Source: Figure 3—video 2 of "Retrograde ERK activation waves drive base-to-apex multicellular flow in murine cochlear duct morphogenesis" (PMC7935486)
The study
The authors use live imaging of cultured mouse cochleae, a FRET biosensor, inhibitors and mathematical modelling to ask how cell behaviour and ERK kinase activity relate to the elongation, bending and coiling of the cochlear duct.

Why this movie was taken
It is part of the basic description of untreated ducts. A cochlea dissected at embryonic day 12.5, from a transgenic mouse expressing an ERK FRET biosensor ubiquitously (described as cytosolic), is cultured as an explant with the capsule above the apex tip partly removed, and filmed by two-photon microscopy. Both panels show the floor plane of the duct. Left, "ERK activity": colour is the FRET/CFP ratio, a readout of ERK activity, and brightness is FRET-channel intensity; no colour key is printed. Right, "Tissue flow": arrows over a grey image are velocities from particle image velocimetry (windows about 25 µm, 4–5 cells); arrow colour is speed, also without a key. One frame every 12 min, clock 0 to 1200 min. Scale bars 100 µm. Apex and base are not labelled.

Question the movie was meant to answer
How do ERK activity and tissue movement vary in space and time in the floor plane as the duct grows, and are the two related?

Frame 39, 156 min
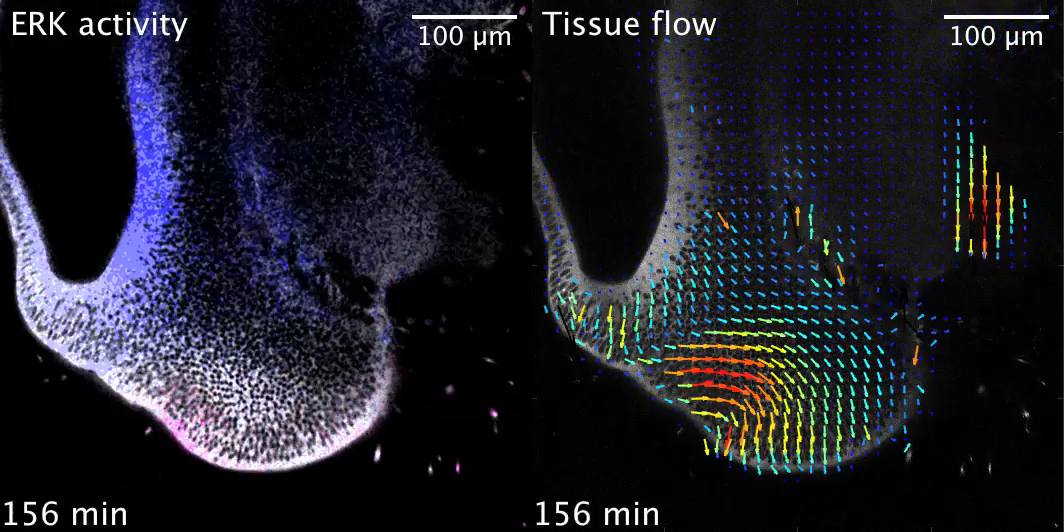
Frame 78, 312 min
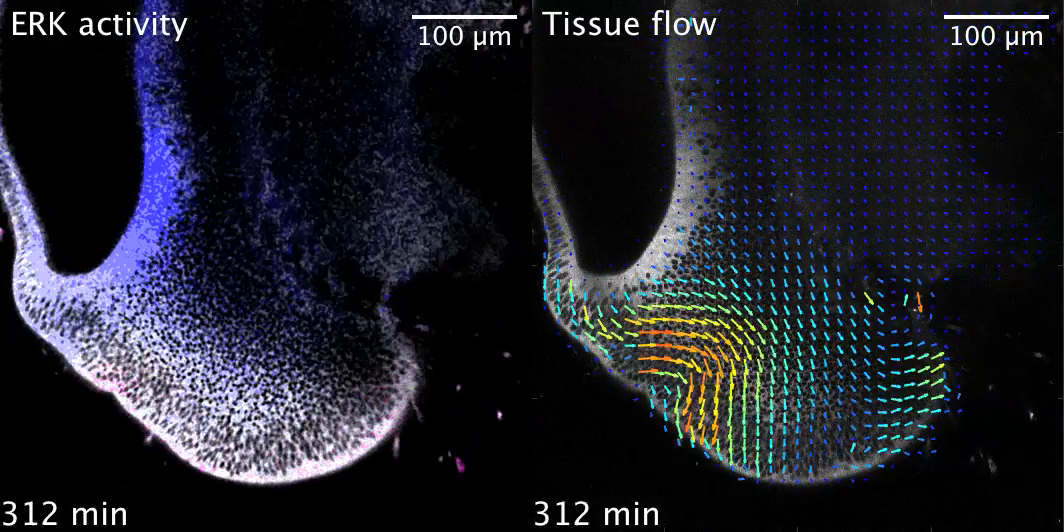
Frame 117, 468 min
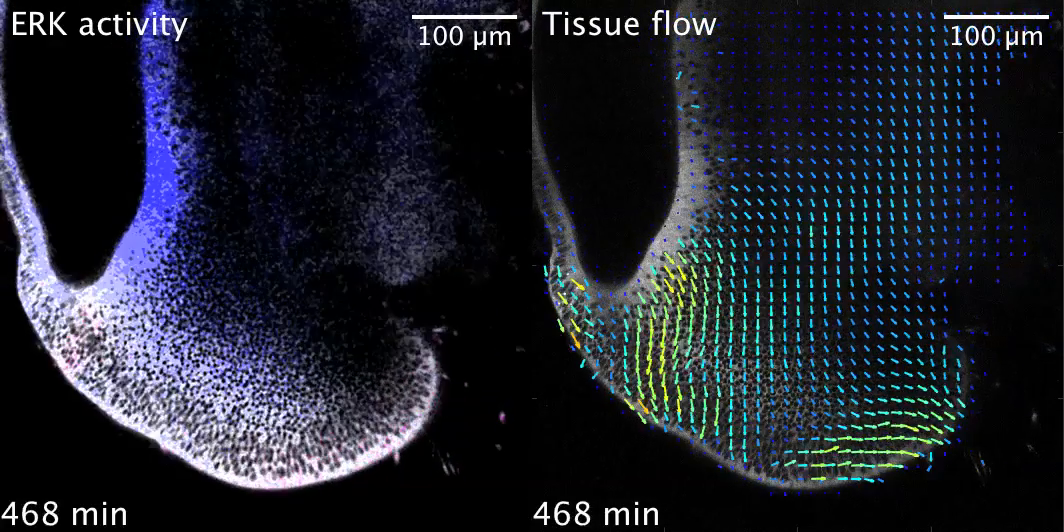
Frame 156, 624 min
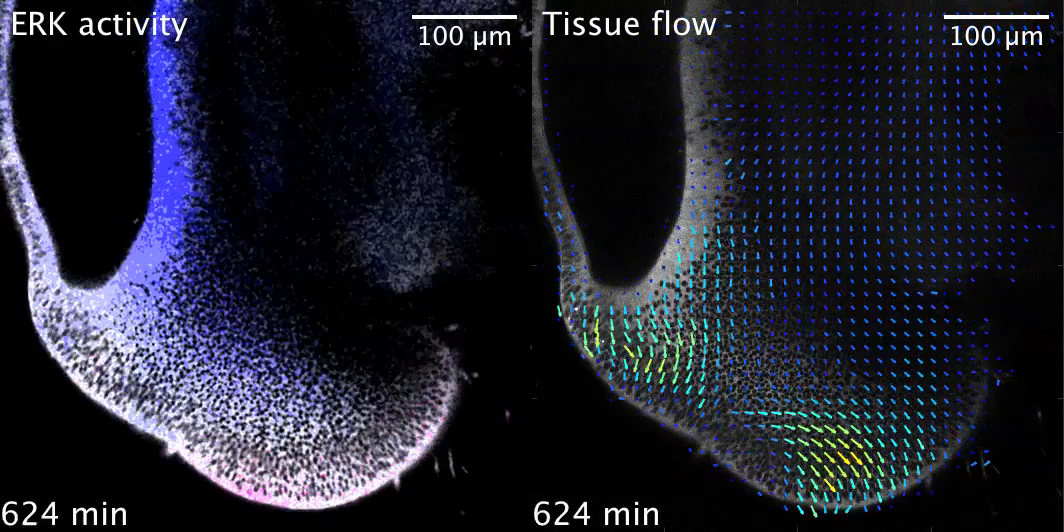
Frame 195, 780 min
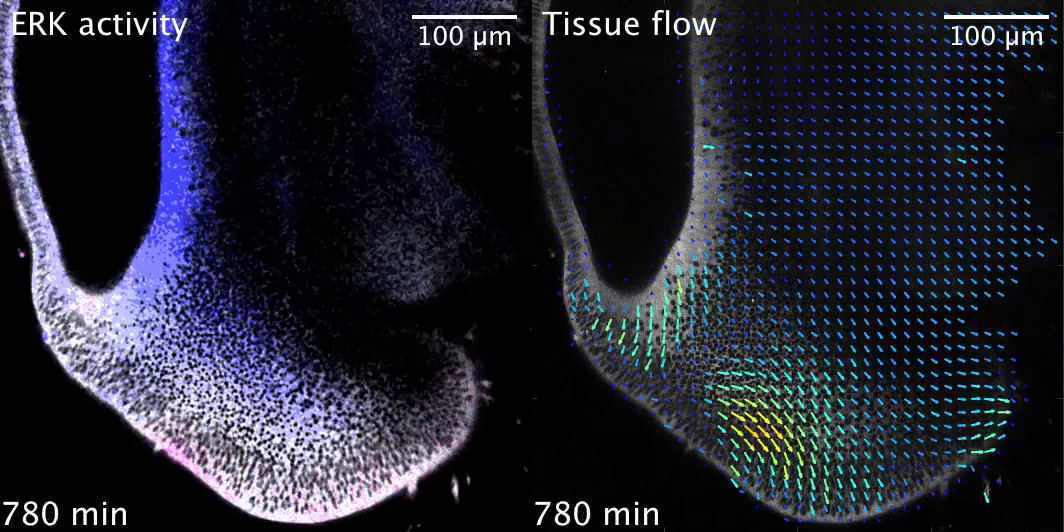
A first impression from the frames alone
The second cycle begins as a flow wave; clear ERK activation joins hours later. Seen: outward flow appears at the far rim by 300 min, shifts along the margin, and is near top speed at 516 min, while the ratio there is still near its earlier level; a distinct high-ratio patch is clear only at about 530-540 min. From other work, stretch can activate ERK in epithelia. Inference: movement may start upstream of strong ERK activity and ignite it once deformation passes a threshold, or once the tissue enters a more excitable lateral region.

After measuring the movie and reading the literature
Tissue flow outruns ERK near cochlear tip
In one growing mouse cochlea, one wave of cell movement toward the tip built up 2-3.5 hours before a weak ERK rise in a short stretch just behind the tip, whereas at the rim itself the two began together and farther back ERK trailed by about an hour or less.

Two tests needed to decide the idea could not be run: blocking MEK before a new cycle, and measuring flow in a second untreated explant. Everything below rests on one cochlea and one fully visible cycle onset.

The cochlear duct lengthens as cells on its lateral floor surge toward the apex while zones of flow and ERK activity travel the other way. The reader proposed that the second cycle starts as movement at the far rim and that ERK joins hours later.

The movement is real. Apexward flow reaches half speed at 276-288 min near the rim; its peak reaches the mid-margin at 516 min and nearer the base at 864 min. ERK timing depends on place. At 5 of 18 margin positions, 300-380 µm along, a weak ERK rise follows flow by 1.8-3.4 h at half-height. At 9 of 18, farther base, it follows by 24-72 min; at the 4 nearest the rim it is within 48 min. A rim pulse accompanies flow onset in one of three tracked sites and is only about two standard deviations above background. A magenta edge is visible by 480 min.

Several measurements weaken the hours-long lag. Peak to peak, 3 of the 5 positions lag by only 48-72 min. Total speed, as opposed to its apexward part, peaks with ERK at about 290-325 µm, and correlation at 160-320 µm even has ERK leading by 36 min. Cells tracked from 280 µm show both rising together. In the third cycle ERK at the rim is already high before flow, so flow-first holds for 1 of 2 onsets.

Neighbouring planes matter. Video 4, apparently the same explant, has the authors' second-peak arrow at the tip from 420 min, before the floor patch. The roof-tip rise, from about 360 min, still follows floor flow onset, though the far side of the tip is hidden. Roof ERK is tonically high, so initiation without ERK is not shown.

The paper already reports deformation preceding ERK by 24 min, plots a flow bump with little ERK response and models weak modulation near the tip. I therefore favour, as inference, its stretch feedback seen where ERK oscillates weakly. Against this, stretch and ERK are uncorrelated at 320-470 µm. An ignition threshold is untested, and the gradual growth of ERK amplitude gives it no support; threshold theory exists elsewhere.

What is left as new is the far-rim flow onset and the position-dependent lag, in one cycle of one explant.

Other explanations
1) ERK driver outside this plane (about 22%). For: paper says roof-apex ERK is constitutively active and peaks descend from apex-roof to base-floor; second-peak arrow at the tip by 420 min. Against: the roof-tip box is flat (0.31-0.35) from 180 to 324 min, rises from about 360, peaks about 612, after floor flow onset at 276-288; mid-lateral and floor-lateral tip boxes rise later still. The boxes are fixed while the tip grows, and the far side of the tip is hidden, so this is not decisive.
2) Weak local ERK pulse at the far rim starts the flow (about 12%). For: half-rise 36 min before to 12 min after flow at s=420-460, one clear tracked site of three. Against: about 2 SD; covering tissue at the rim changes and it is dim.
3) Threshold or excitable ignition, the reader's idea (about 6%). For: a crest appears as the wave moves baseward. Against: ERK amplitude grows gradually, without a step; threshold not tested.
4) The long lag comes from the chosen measure (about 10%): half-rise timing of a weak signal and the apexward component exaggerate it. For: peak lags of 48-72 min at 3 of 5 positions, and no lag with total speed. Against: 15 of 15 shallow position-band pairs give 96-264 min.

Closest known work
PMC7935486 (opened, source): same explant and wave, deformation before ERK by 24 min on the lateral side, and one flow bump without ERK already plotted. Left as new: far-rim flow onset and a longer, position-dependent half-rise lag at weak ERK amplitude just behind the tip, in one cycle. PMC12395394 (opened): theory of threshold stretch activating ERK-linked contractility with a refractory period; same idea as the reader's ignition, no cochlear data. PMC8548211 and PMC7892579 (abstracts in search only): ERK waves and migration, no cochlear onset timing. Hino 2020 and Boocock 2021, cited by the source for this feedback, were not found in the search and not opened.

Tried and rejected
Duplicate frames found (each point shown three times), no splice seen. Depth bands varied: stable at 0-56 px, unreliable deeper. Fixed and tracked positions compared: far-rim pulse seen in both; tracked s=280 shows no lag. Lagged correlations against circular shifts: 5 of 20 exceed the 95% null, one ties, and one of the five peaks at the edge of the lag range; no significance claimed. Third cycle: at s=400 ERK peaks at about 780 min before flow (960-1020), against flow-first; at s=350 flow rises at 900-1080 while ERK falls, flow without an ERK rise. Drug-movie PIV used guessed pixel sizes and gave no usable onset. LUT calibration not attempted.

